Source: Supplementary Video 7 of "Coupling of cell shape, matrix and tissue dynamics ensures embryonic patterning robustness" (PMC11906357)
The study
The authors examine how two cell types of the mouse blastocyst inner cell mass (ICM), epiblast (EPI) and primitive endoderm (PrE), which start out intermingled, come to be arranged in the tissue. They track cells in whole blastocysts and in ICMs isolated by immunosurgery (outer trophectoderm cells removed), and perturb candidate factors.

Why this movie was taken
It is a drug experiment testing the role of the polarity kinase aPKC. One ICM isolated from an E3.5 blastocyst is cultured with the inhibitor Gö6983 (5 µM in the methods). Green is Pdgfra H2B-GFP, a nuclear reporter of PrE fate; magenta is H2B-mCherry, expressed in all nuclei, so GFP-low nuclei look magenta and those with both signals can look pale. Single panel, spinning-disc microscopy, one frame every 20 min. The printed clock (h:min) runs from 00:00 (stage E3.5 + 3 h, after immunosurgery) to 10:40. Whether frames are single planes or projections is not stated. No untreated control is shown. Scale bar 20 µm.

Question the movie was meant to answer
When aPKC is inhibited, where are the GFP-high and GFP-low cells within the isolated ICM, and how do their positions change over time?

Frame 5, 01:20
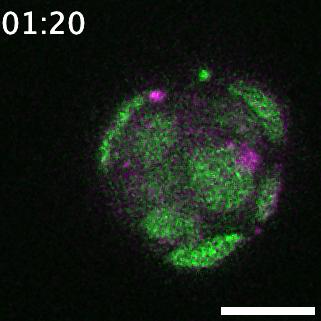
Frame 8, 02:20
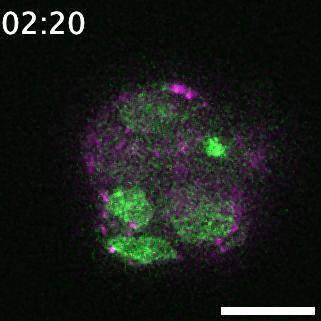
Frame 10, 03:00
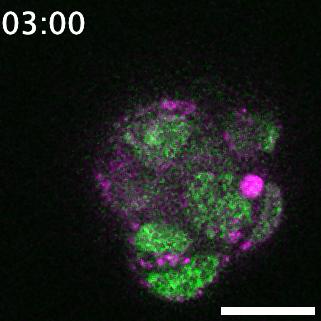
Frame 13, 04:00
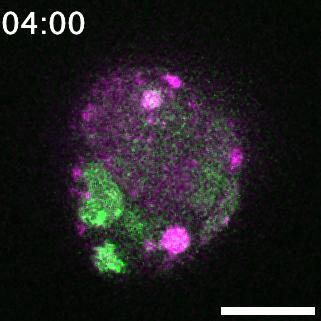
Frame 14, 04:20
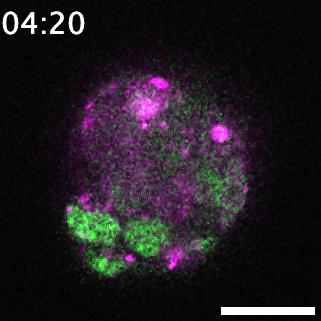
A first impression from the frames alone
Compact bodies appear to change twice from both labels to H2B-mCherry only, as if dead-cell chromatin were being acidified inside a living neighbour. Seen: a pale, doubly labelled body appears at the shoulder of the deep reporter-positive nucleus at 00:40. By 01:20 a similarly placed body is mainly mCherry, it is still near that nucleus at 02:00, and a bright mCherry-only sphere lies there at 03:00. A second compact body carries both signals at 03:40 and 04:00, looks mixed at 04:20 and is mainly mCherry by 04:40 to 05:00. The change takes roughly 40 to 60 min each time. Known: GFP is more acid-sensitive than mCherry, and blastocyst cells can engulf apoptotic neighbours. Inference: mCherry-only bodies may include PrE-derived corpses being digested, so debris lacking GFP cannot be assigned to epiblast, and the two reporters may act as an unplanned clock of corpse processing. Identity is uncertain across frames, especially 02:20 to 03:00, and focus or bleaching could contribute.

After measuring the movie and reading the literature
One body loses green while red grows
In one drug-treated clump of mouse embryo cells, one of the two reported bodies does go from green-plus-red to almost pure red within about an hour, but its red grows several-fold at the same time and such losses of green are no commoner than gains, so acid digestion of a dead cell is possible but untested.

When a blastocyst cell dies, its chromatin condenses and a neighbour may engulf it. In acid, GFP dims before mCherry, so doubly labelled debris could turn red. The first reader proposed that this happens twice in this aPKC-inhibited ICM. The tests that would decide it (z-tracking, membrane and death labels, an acid dye, bafilomycin) cannot be run on a single-panel movie.

One of the two cases survives as a colour change. At the upper margin a compact body carries both labels at 03:40 and 04:00 and is almost purely red by 04:40-05:20: its core GFP excess goes +57, +69, +30, +13, +14, -5. Living GFP-bright nuclei keep their brightness. The other case is not a track: its first pale appearance coincides with the edge of a bright GFP nucleus, the red comes and goes, and nothing is there at 02:20.

Several measurements go against the acid reading even for the surviving case. Quenching should leave mCherry level, but summed red rises about sevenfold, the red patch grows from about 11 to 53 um2 and total GFP in it does not fall steadily. The body is already poorer in green than a dying GFP-bright nucleus seen later, so PrE origin is unproven. Across all linked red bodies, green falls sharply 3 times and rises sharply 5 times in 87 links; in the untreated ICM, 37 falls and 42 rises in 290. There is no one-way conversion in the population, although living nuclei in the sample could mask a rare one.

Context is suggestive but thin. The untreated ICM has similar red bodies, so the drug is not required. There, one debris cluster outside the tissue keeps both labels for over two hours (G/R 0.69-1.62) while one surface body sits at 0.07-0.15. Different cells of origin could explain that equally well.

The paper does not discuss these bodies, although Extended Data Fig. 4d and Fig. 1c show them. The figure stamps frames 15 min apart, the movie and Methods 20 min, so any duration is uncertain by a quarter. Engulfment of dying cells in mouse blastocysts, with acidic organelles at nearly all TUNEL-positive nuclei, is already known, as is loss of GFP in acidic phagosomes.

My commitment: event B is a real local change, in which degradation of dead material is the single likeliest contributor (45%) and a changed section or a different object the chief rival (35%). Engulfment and acidification are not seen. GFP-negative debris is best left unassigned to either fate.

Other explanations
1. Different objects or optical sections (about 35% for event B, 75% for event A). For: frame-to-frame correlation 0.82-0.93, shifts up to 34 px, body absent at 02:20, red area up fivefold at B, and GFP gains as common as losses, as focus changes and relinking would give. Against for B: the same marginal red streak accompanies the site in frames 12-16.
2. Red gain alone: red vesicles or fragments joining, compaction or autofluorescence (about 15% as the main cause for B, likely a contributor). For: sevenfold red rise, satellites, tissue-wide red rise. Against: core GFP excess falls.
3. Drug fluorescence in acidic or dead material (about 5%). Inference only; no paper on Go6983 fluorescence found. Against: like bodies occur untreated.
4. Overlap with a neighbouring GFP nucleus: likely at frame 3; possible for B at frames 12-13, where a faint GFP nucleus lies alongside, although red-green correlation in B is 0.75-0.89.
5. Photobleaching: rejected.
6. A GFP-low cell from the start. Bright living nuclei/plates have G/R excess 1.6-6 and a dying GFP-bright nucleus 1.6-2.1; B is already about 0.6 at frame 12. A PrE origin is not shown.

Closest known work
Nearest: PMC8085119 (opened): apoptotic cells in mouse blastocysts are engulfed by neighbours in ICM and TE; 95.8% of TUNEL nuclei co-localise with LysoTracker. Same tissue and biology; fixed/static, no dual histone reporter, and LysoTracker could not separate engulfed corpses from dead cells with lysosomes.
PMC7612538 (opened): CharON; notes that GFP probes are quenched in acidic endosomes/lysosomes and pairs fading green with a red acid sensor that brightens; maximal acidification about 25 min in fly embryos. Same logic; its red sensor is engineered to brighten in acid, which mCherry is not.
PMC4922577 (opened): corpse processing by fly follicle epithelium; other markers.
PMC11864615 (abstract only): tandem reporters of delivery to lysosomes.
PMC9205596 (abstract only): cyst cells acidify live germ cells.
Left as new: only the possible use of Pdgfra H2B-GFP with H2B-mCherry as a corpse clock, for which no paper was found and which is untested here.

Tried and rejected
Event A as one track: rejected. A general one-way conversion: no bias, 3 falls vs 5 rises here and 37 vs 42 in Video 1. Bleaching: rejected. Bleed-through: small. Drug as sole cause of red bodies: they occur untreated. Red not being nuclear H2B-mCherry: some nuclear signal present (nucleus/ring 1.13-1.28, weaker than 1.37-1.60 in Video 1), though green spill could add. Depth trend of GFP-poor bodies (0.62 at 1-3 um, 0.90 beyond 6 um): not used as support, because GFP-bright nuclei are themselves peripheral and are counted. Outside debris in this movie: keeps green (G/R 1.64-2.62, frames 30-32) but is not measurable at frames 28 and 33. Blob counts between movies: dropped, detector picks living nuclei.

